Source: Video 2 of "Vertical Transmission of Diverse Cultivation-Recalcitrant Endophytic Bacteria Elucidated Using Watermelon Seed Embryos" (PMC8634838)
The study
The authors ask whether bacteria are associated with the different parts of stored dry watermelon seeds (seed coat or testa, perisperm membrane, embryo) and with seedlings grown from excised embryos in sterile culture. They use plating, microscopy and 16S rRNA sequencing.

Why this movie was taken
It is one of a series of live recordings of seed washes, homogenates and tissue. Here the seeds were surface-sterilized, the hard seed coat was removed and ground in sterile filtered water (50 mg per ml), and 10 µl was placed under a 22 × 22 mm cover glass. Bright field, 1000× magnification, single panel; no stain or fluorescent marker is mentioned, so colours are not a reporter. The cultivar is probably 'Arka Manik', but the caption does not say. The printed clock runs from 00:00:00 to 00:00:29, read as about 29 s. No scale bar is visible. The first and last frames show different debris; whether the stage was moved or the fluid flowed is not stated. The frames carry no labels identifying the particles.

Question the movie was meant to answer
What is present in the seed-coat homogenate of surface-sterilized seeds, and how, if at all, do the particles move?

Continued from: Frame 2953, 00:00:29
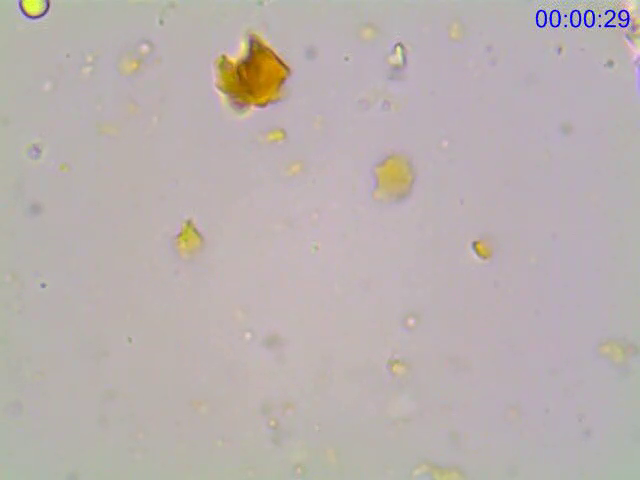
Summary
The seed coat of a mature watermelon seed is dead, stiff, probably lignified tissue (PMC9923051), so grinding should release wall fragments, cell contents and any bacteria sheltered within; bacteria have been cultured from surface-sterilized watermelon seeds in other work (PMC4924336). The homogenate shows such a mixture: tinted wall fragments, round refractile bodies and loose or clustered granules, some bacterium-sized. From 0 to about 19 s, the focus travels through the water film and back. Coat pieces and round bodies blur and then return almost in place, so they stay intact and nearly still, while grains come into focus at many depths. The changing number of granules therefore reflects focus, not growth, release or death. From about 19 to 26 s, the slide is moved repeatedly, and the resulting streaks, such as the apparent rod at 19 s, are not bacteria. In the rests between, about 20–26 s, small rods wobble beside a wall fragment, one of them at the tip of a thin strand, and a two-lobed body turns. During the final rest, about 26–29 s, small grains wander independently of the coat chips, as thermal motion predicts.

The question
The movie answers partly. The start and end frames clearly show torn, tinted coat tissue, refractile bodies and many small granules. Movement is best judged in the still periods, at 0–3 s, in the short rests of 20–26 s and at 26–29 s: large pieces stay put or creep together, while small bodies jiggle, turn or drift in differing directions, fitting thermal motion with perhaps weak local flow. I saw no sustained, directed run. The movie does not show whether the granules and short rods are bacteria, whether they are alive or whether they came from inside the coat. Refocusing (13 s) and slide movement (19 and 24 s) leave little time for tracking, so slow or rare swimmers remain possible.

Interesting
1. Short rods near a wall fragment (about 20–23 s) wobbled while staying close to it, and one pivoted at the end of a thin, beaded strand. They are similar in length to the rods in the authors' recording of an unsterilized seed wash (Movie 1), where the rods I followed also turned without making a run. They could be bacteria tethered to the coat by mucilage or wall polymers, or slivers on torn wall. Confidence is low. A DNA stain, a bacterial 16S FISH probe and longer tracking at fixed focus would test this.

2. Round bodies acted as small lenses and survived refocusing unchanged (about 7–19 s). They may be oil droplets, either from coat cells or carried over from the oil-rich embryo, which would mean that other tissue contaminates the coat preparation. The lens behaviour is clear, but their identity is uncertain. Nile red staining and a homogenate of carefully cleaned coat would help.

3. Coat fragments differ strongly in tint: at 29 s the faceted chip is deep amber, whereas the plate and wedge are paler. This could reflect thickness, or coat layers with different phenolic content that might offer bacteria different shelter. The difference is clear, but its cause is a guess. Phloroglucinol or vanillin staining of coat sections, combined with FISH, would test it.

